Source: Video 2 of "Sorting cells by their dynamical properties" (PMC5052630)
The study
The authors combine microfluidic experiments and computer simulations to follow human red blood cells through deterministic lateral displacement devices (arrays of round posts, each column shifted slightly sideways from the one before). They vary device height (11 or 4 µm), row shift, and viscosity contrast C, the viscosity inside the cell divided by that of the surrounding medium.

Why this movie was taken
It is an experimental recording (not a simulation) of a cell travelling through the array. The supplement groups its videos under C = 5 (buffer) and C = 1 (dextran added); which of these this file shows, and which device and section, is unsure. The image is greyscale with no fluorescent marker visible. The large dark-rimmed circles are the fixed posts, 20 µm in diameter and 32 µm centre to centre; the small object at the left edge of the first frame is taken to be a red blood cell. Flow is taken to be left to right. No clock or scale bar is visible, and about half the frames are duplicates.

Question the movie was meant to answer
How does a red blood cell move, orient and change shape as it passes the posts, and what path does it take relative to the rows?

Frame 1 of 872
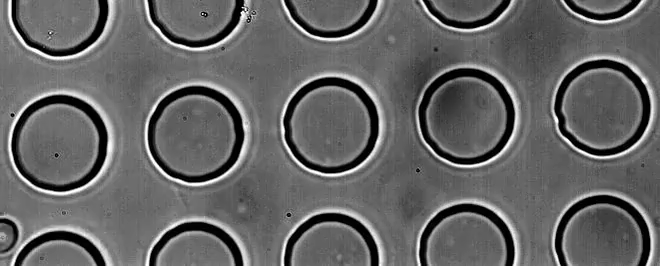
A human red blood cell is entering an array of rigid posts that will test how its shape and motion set its path. The cell has no nucleus: a haemoglobin solution fills a fluid lipid membrane backed by an elastic spectrin network. Its surplus membrane area lets it bend, tumble or circulate its membrane (tank-tread) at nearly constant area and volume.

Each column here is offset by roughly 2 µm, judged from the post spacing, so the rows climb gently across the flow. In such arrays, a cell that behaves as small follows the streamlines and periodically slips between posts to the next row (zigzag), while one that behaves as large is bumped along the tilted row (displacement). A red cell's effective size depends on its orientation and deformation, which channel depth and viscosity contrast should alter.

The cell now sits at the upstream edge, near the shoulder of a lowest-row post. Its visible part is rounded, about 8–9 µm tall, with a paler centre, consistent with a biconcave disc seen nearly face-on and little deformed. The edge of view cuts it off, so its full outline is uncertain. One frame cannot show whether it is rotating, tank-treading or which path it will take.

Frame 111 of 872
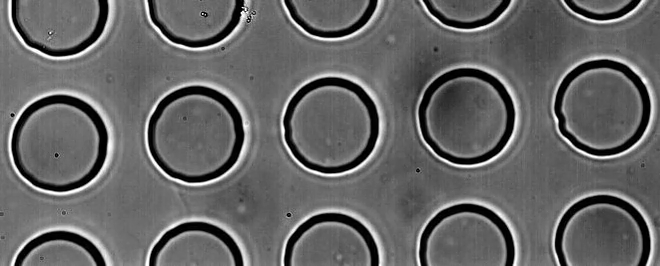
The red cell has crossed the view and left downstream, turning end over end on the way. It soon swung from nearly face-on to edge-on, a dumbbell about 9 by 3 µm; standing on edge fits the 11 µm channel, since a 4 µm one would prevent it. Before the third post it only rocked. Between the third and fourth posts (frames 37–57) its axis dipped front-down, passed upright and levelled with its ends exchanged, a half turn within one column. Faster fluid away from the wall would drive this sense of rotation, so it looks tumble-like, although membrane circulation on top cannot be excluded. Before the fifth post it only rocked again.

The ride looks displacement-like, but the cell's mid-gap height above the next post fell from 9 to 6 µm over four gaps, so it climbed only about half as much as the row. It passed over the fifth post and slowed on the far shoulder, steepening, with a dent on the side away from the wall. It last showed roughly level with where the next post's midline should lie, so a zigzag was probably beginning out of view.

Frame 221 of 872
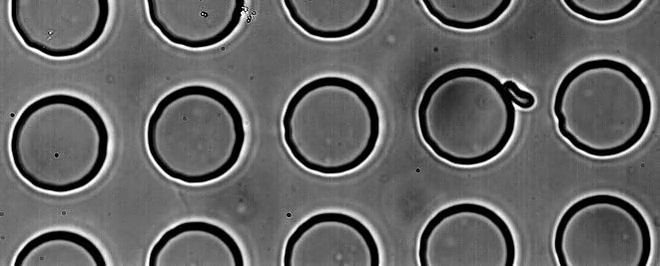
A second red cell, one row up, has turned over twice while riding its row and now bends off the fourth post. It is very probably a new cell, because flow would not carry the first one back upstream. Between the second and third posts (frames 143–163) its axis dipped front-down, passed upright and levelled with its ends exchanged. Its outline was oval in the gap and slender again at the crest, so the disc also rolled partly toward face-on. A second half turn, in the same sense, probably followed between the third and fourth posts, where a nearly round outline makes the axis less certain. Both suit faster fluid away from the wall; membrane circulation may add to them.

The cell loses height quickly: its mid-gap centre stood about 8, 6, then 3 µm above the next post. It therefore met the fourth post near the stagnation zone, slowed sharply, flattened against the wall and crept over the top. It now dips into the gap as a slender, bent profile with its tail at the wall, where contact and shear probably bend the spectrin-backed membrane. Its path is still above the row, but barely.

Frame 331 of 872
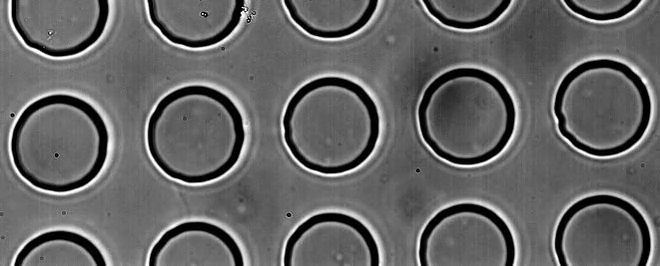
The second red cell has zigzagged: it slipped between the fourth and fifth posts and passed beneath the fifth, dropping one row relative to the tilted array. Its displacement-like ride was therefore probably the long leg of a zigzag. With a 2 µm shift per 32 µm column, a small particle would be expected to drop about once every 15–16 posts. The cell probably slipped because its thin side faced the fourth post, leaving its centre inside the streamlines that dive into the gap.

Released from the wall, its bent body straightened into a dumbbell about 9 by 3 µm, consistent with elastic recovery of membrane and spectrin. This time it did not turn over in the gap. It kept a front-down tilt, sped up and swung level beneath the fifth post. It then swung front-up along the downstream shoulder, folding within a few frames into a sharp V that opened away from the wall. Turning front-up reverses the sense of its turns above the posts, as expected when the faster fluid lies on its other side. The slowing, widening flow may have compressed and folded it. It left still folded, and no cell has followed.

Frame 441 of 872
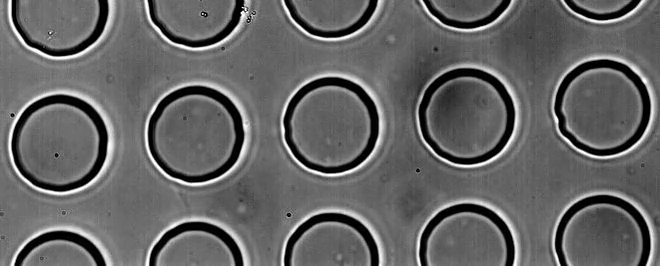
No red cell is in view at any moment checked across this interval, and the array itself is unchanged. The earlier cells each stayed in view long enough to be followed over several posts, so an unseen crossing is unlikely unless the flow became much faster. With no moving cell, the flow cannot be judged here.

The gap suggests a dilute suspension, in which cells pass singly. The second cell's bending and its drop between the fourth and fifth posts are therefore best explained by its own interaction with flow and posts, since no neighbouring cell was seen to push it. It also left nothing visible on the fourth post where it had slowed, so its membrane probably pressed there briefly or rode on a thin fluid film, without lasting adhesion. The interval adds nothing on tumbling, tank-treading or viscosity contrast.

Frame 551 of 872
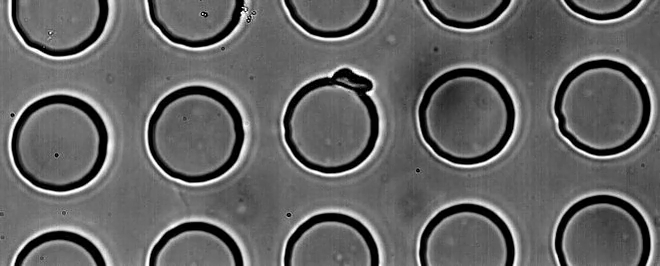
A third red cell rides over the first three posts of the same row, and it folds, unfolds and turns over. It arrives already dented, and on the first post's downstream shoulder it folds into a V opening away from the wall. In the gap the folded body rotates as a unit: the V comes to face downstream and then, as it opens, the next post. By the second post's crest it is an arch about 10 µm long, concave toward the wall. The cell itself has therefore rolled half a turn, carrying its fold with it, while the unfolding is consistent with an elastic spectrin network. In other post arrays, red cells at low stress likewise tumble, bend by up to 90° and recover between posts [PMC8303182]. Membrane circulation could add to this, but is not needed to explain it.

A second half turn follows before the third post, again with the upper end moving ahead, as faster fluid away from the wall would drive. The cell meets that post only about 3 µm above its midline, slows markedly near the stagnation zone, flattens against the wall, then speeds up over the top. It now bends down the far shoulder, with its rear raised. Like the second cell, it may soon zigzag.

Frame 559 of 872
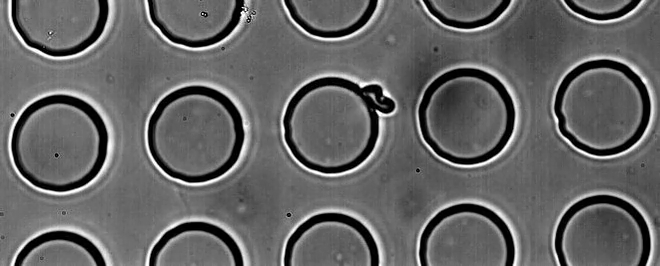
The third red cell is buckling as it slides off the third post's downstream shoulder. A shallow dent on its side away from the post deepens into a sharp notch, leaving a raised rear lobe and a rounded front lobe, while its overall length shrinks by about a micrometre. Its axis steepens along the curved wall, and its steps seem to shorten, although duplicated frames make speed uncertain.

This fold resembles the V seen off the first post, so its recurrence there points to local forces rather than permanent damage. Flow slows as the passage widens, so the rear probably pushes toward a slower front and compresses the cell lengthwise. The thin membrane and spectrin shell gives way by bending, perhaps at a dimple. Progressive notching suggests folding more than a flip, but membrane circulation remains possible.

The front lobe now projects off the wall into the gap. The cell's centre is still above the next post's midline by about 4 µm, so its path is undecided.

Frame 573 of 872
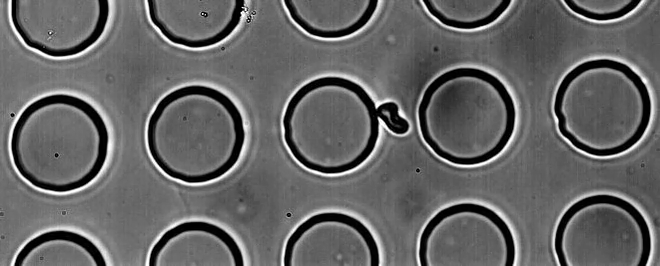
The third red cell is sinking into the slow space between the third and fourth posts, and a zigzag now looks likely. Its centre has dropped from about 4 µm above the fourth post's midline to level with it or just below, and its front lobe lies clearly below. The drop is not complete, since the cell has yet to pass beneath that post.

The cell moves about 5–6 µm and slows over the interval, as expected where flow weakens in a post's wake, though duplicated frames blur the rate. It keeps a similar downward tilt while the wall curves away, so its body peels off and only the rear tip stays at or near the post. That tip keeps sliding along the wall, which argues against firm adhesion.

The notch softens into a broader dent, giving a bean-like outline, while length stays near 9 µm. Weaker compression probably lets membrane and spectrin begin unbending. The two lobes keep their order, so no flip is seen; membrane circulation remains unresolved.

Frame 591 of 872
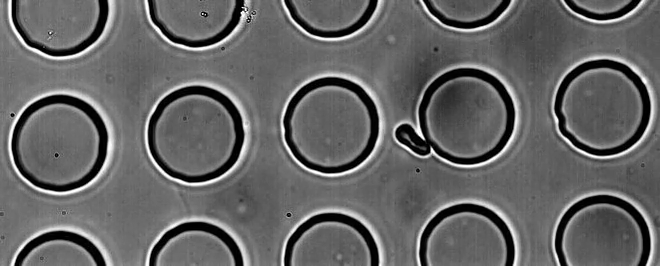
The third red cell is now almost committed to a zigzag: its whole body lies below the fourth post's midline, its centre by 5–6 µm, although it has yet to pass beneath that post. Its rear tip leaves the third post early in the interval without a visible membrane tether, which further argues against firm adhesion.

The cell moves most slowly while free in mid-gap, as expected in the weak flow between two posts, then quickens downward and forward; duplicated frames make the rates approximate. The front lobe reaches the fourth post's lower upstream wall and slides along it, probably carried by fluid diverted beneath the post.

Released from compression, the cell keeps unbending. Its dent shallows and the body lengthens slightly into a slender, gently curved dumbbell, consistent with elastic recovery of membrane and spectrin. The front lobe narrows at the wall, perhaps from contact, though optical overlap blurs that edge. The cell stays edge-on at a similar tilt, with no flip; tank-treading remains unresolved.

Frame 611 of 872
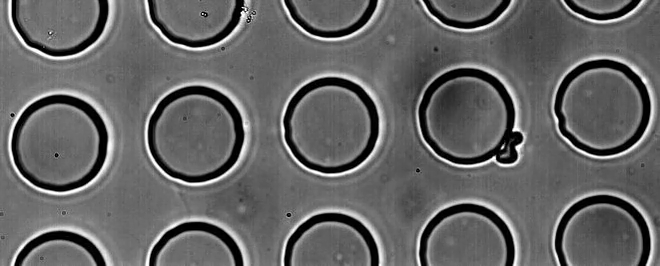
The third red cell has completed its zigzag by passing beneath the fourth post, one column earlier than the second cell made its drop. It creeps along the lower upstream wall, moves fastest under the post where the passage is narrowest, then slows sharply on the downstream shoulder, as flow through a contracting and widening gap predicts.

The disc stays edge-on and close to the wall, pivoting with its curve from front-down, through level, to steeply front-up. The same lobe leads throughout, so wall-following, probably aided by near-wall shear, explains this turn without a full flip; membrane circulation remains unresolved.

As it slows, a dent on the side away from the post deepens into a notch, the front lobe narrows and the rear broadens. This mirrors the buckling behind the third post and strengthens the idea that lengthwise compression in decelerating flow reversibly folds the membrane and spectrin shell.

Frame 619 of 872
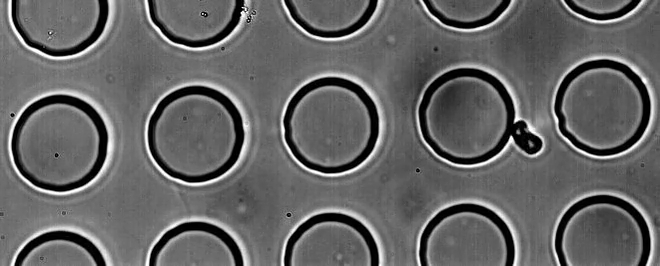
The third red cell is turning over: its broad rear lobe swings outward and downstream past the narrow front lobe, which lags at or near the fourth post. The former rear moves about 6–7 µm while the front moves only about 2 µm, carrying the disc's long axis from steeply front-up past upright. The body now points off the wall, so wall-following alone no longer explains the rotation. Faster fluid away from the wall probably pushes the outer lobe around the slower inner one.

Since it met the lower upstream wall, the cell has rotated nearly half a turn. Its two earlier half turns, above the posts, went in the opposite sense. Below a post the faster fluid lies on the cell's other side, so the reversal supports near-wall shear as the driver. In simple shear, red cells tumble like rigid bodies at low stress but tank-treading cells hold a nearly constant orientation [PMC8767062]. The turning therefore looks tumble-like, though it cannot establish C.

The notch shrinks to a small cleft as the cell lengthens slightly, from about 8.5 to 9 µm, consistent with the spectrin-backed membrane unfolding. It remains below the fifth post's midline, so the zigzag holds.

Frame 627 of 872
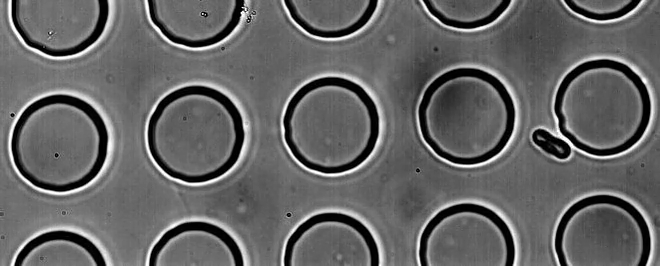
The third red cell has completed its half turn, and its former rear lobe now leads. Its long axis keeps rotating in the same sense, from about 55° to 30° off the flow. This strengthens the tumble-like reading: the disc arrived at the fourth post tilted front-down and leaves tilted the same way with its ends exchanged. Membrane circulation on top of this is still possible, and C stays undetermined.

The lagging lobe comes away from the fourth post early on without a visible tether, again arguing against firm adhesion. The cleft closes as the cell lengthens to about 10 µm and thins to about 3.5 µm, regaining a nearly straight, edge-on dumbbell. This is consistent with elastic unfolding of membrane and spectrin once compression eases.

The cell drifts about 6 µm, mostly downstream and slightly down, seemingly quickening. Its new front reaches or nearly reaches the fifth post's lower upstream wall, with its centre about 8 µm below the midline, so it should pass beneath.

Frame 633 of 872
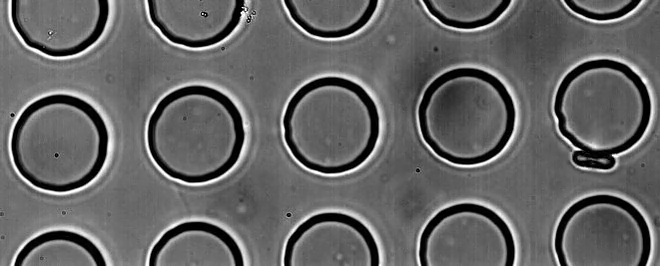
The third red cell is being carried beneath the fifth post, as the last note expected, so it stays in the row it dropped to. Its centre is now about 2 µm short of the post's lowest point, pressed close to or touching the wall. It travels about 11 µm, taking its longest step late, where fluid is squeezed into the narrowest part of the passage; duplicated frames make the rate approximate.

The disc stays edge-on while its axis turns from about 30° front-down to nearly level, in the same sense as the tumble. This repeats its approach to the fourth post. Both wall-following and the shear of slow near-wall fluid favour this turn, so it does not show a second tumble.

The cell keeps a nearly straight, dimpled dumbbell about 10 µm long, with no fold returning. Buckling so far has come on downstream shoulders, so its absence in this contracting flow supports deceleration as the cause. Membrane circulation remains unresolved.

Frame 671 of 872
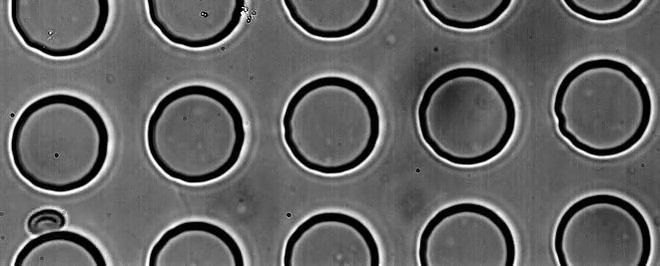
The third red cell has left beneath the fifth post, keeping to the row it dropped into, and a fourth has entered over the first lowest-row post. While still partly visible, the third cell was swinging front-up on the fifth post's downstream shoulder, its body bent with a dent on the side away from the wall. Similar bending there and behind the third and fourth posts supports lengthwise compression in slowing flow as the cause, although the edge of view hides its front. Whether it tumbled again lies out of view.

The array then stays empty until the fourth cell appears, again consistent with a dilute suspension. This cell sits just upstream of the post's crest, at or near the wall, as an oval about 8.5 by 5.5 µm with a curved inner band. It is probably a tilted, slightly cupped disc, seen between edge-on and face-on. One sighting cannot show whether it is rolling, tank-treading or heading for a zigzag.

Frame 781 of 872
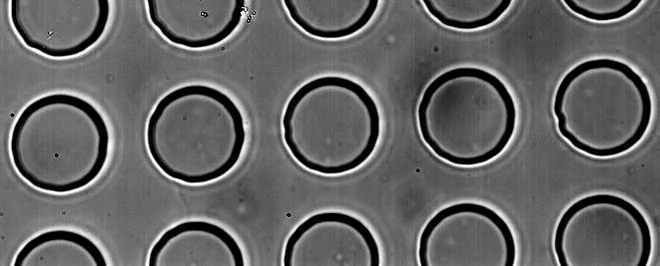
The fourth red cell crosses the whole view without zigzagging, passing over the first five lowest-row posts and leaving above its row. Its mid-gap height above the next post falls steadily, from about 9.5 µm before the second post to 6.5 µm before the fifth. It therefore climbs only about half as much as the row, and this is probably the long leg of a later zigzag.

The cell looks broad and cupped over the first three posts and nearly circular in the gap before the fourth, so its disc is tilted toward face-on. Its cup opens toward the wall at the third post but away from it beyond the fourth, so it has probably rolled half a turn between them. It then turns edge-on, crosses the fifth post as a slender, cupped disc, and bends on the downstream shoulder with a dent on the side away from the wall. Keeping its row while edge-on there suggests that its higher path, not just a broad outline, keeps it from dropping.

It covers one column in 14–19 frames, far faster than the third cell's drop, as expected outside the slow gap flow. The array then empties. Membrane circulation remains unresolved.

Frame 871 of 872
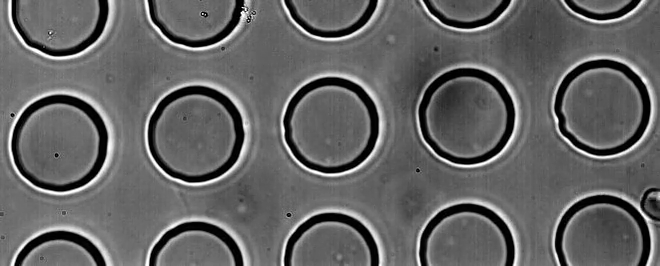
A fifth red cell follows the empty stretch and passes over the lowest-row posts without zigzagging, though it too turns over. Its mid-gap height above the next post falls from about 11.5 µm before the second post to 8 µm before the fifth. It therefore climbs only about half as much as the row, probably on the long leg of a zigzag whose drop lies out of view. It stays broadly edge-on from the second to the third post without dropping, which again points to the height of its path.

Over the first three posts the cell only rocks, curving past the second as a slender disc cupped away from the wall. Between the third and fourth posts (frames 835–851) its axis dips front-down, passes upright and levels with its ends exchanged. Its cup, which faced away from the third post, comes to face the fourth, so the body itself made the half turn. The sense again suits faster fluid away from the posts. It broadens to an oval in the gap, so the disc also tilts toward face-on, and it then only rocks over the fifth post.

At about 15 frames per column, it is slightly faster than the fourth cell. Sparse views cannot exclude membrane circulation, and C is not established.

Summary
A human red blood cell is a haemoglobin-filled membrane bag on an elastic spectrin network. Its path height, orientation and bending set whether streamlines carry it over a post or down into the gap. Five cells cross singly, and each makes at least one tumble-like half turn. The first (frames 1–95) turns edge-on, flips between the third and fourth posts and leaves while sinking. The second (121–273) turns over twice, then drops between the fourth and fifth posts and folds sharply behind the fifth. After an empty stretch, the third (from 459) folds, turns over twice above its row (471–547), folds again (559), sinks (573–591) and passes beneath the fourth post (611). It then makes a half turn in the opposite sense (591–627) and keeps its new row. The fourth (667–747) and fifth (799–871) stay above their row but climb only about half as much as it does. Folds relax within tens of frames, consistent with elastic recovery.

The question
The movie answers much of it. Two cells clearly zigzag (221–273; 559–611). The other three ride above their row while in view, but each loses about 1 µm of height per column, which suggests long legs of zigzags; only five columns are visible. Cells rock over some posts and turn half over between others, while their discs vary from edge-on to nearly face-on. Above the posts the turns share one sense; beneath a post the third cell turns the other way. A fold or cup carried round with the body (475–497; 835–851) shows that the whole cell turns. This is tumble-like, but without a membrane marker added tank-treading cannot be excluded, and C is not established. Standing on edge argues for the 11 µm channel.

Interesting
1. Folds recur on downstream shoulders, in the second cell (261–267) and the third (475, 559, 611), with milder dents in the first and fourth. Another recording from this study shows a cell folding behind four successive posts. Decelerating flow may compress the cell lengthwise and buckle the membrane at a dimple. The recurrence is clear, the cause moderately likely. Test: map local flow with tracer beads, and compare cells stiffened with diamide or low-dose glutaraldehyde.

2. The turning sense reverses when the cell passes below a post instead of above it, so near-wall shear probably drives tumbling. The reversal is clear, though the completed turn beneath a post is a single event. Test: attach a bead to the membrane to separate tumbling from tank-treading, varying C and flow speed.

3. Path height seems to predict dropping. Both zigzagging cells fell one gap after their centre stood only 3–4 µm above the next post's midline, while the fourth and fifth, at 6.5 µm or more, did not drop even when edge-on. Orientation and stiffness may still matter, since shear alignment can make a red cell behave as small as its thickness [PMC4213443]. Confidence is moderate, with five cells. Test: track many cells over at least 16 columns, recording entry height, orientation and single-cell stiffness.

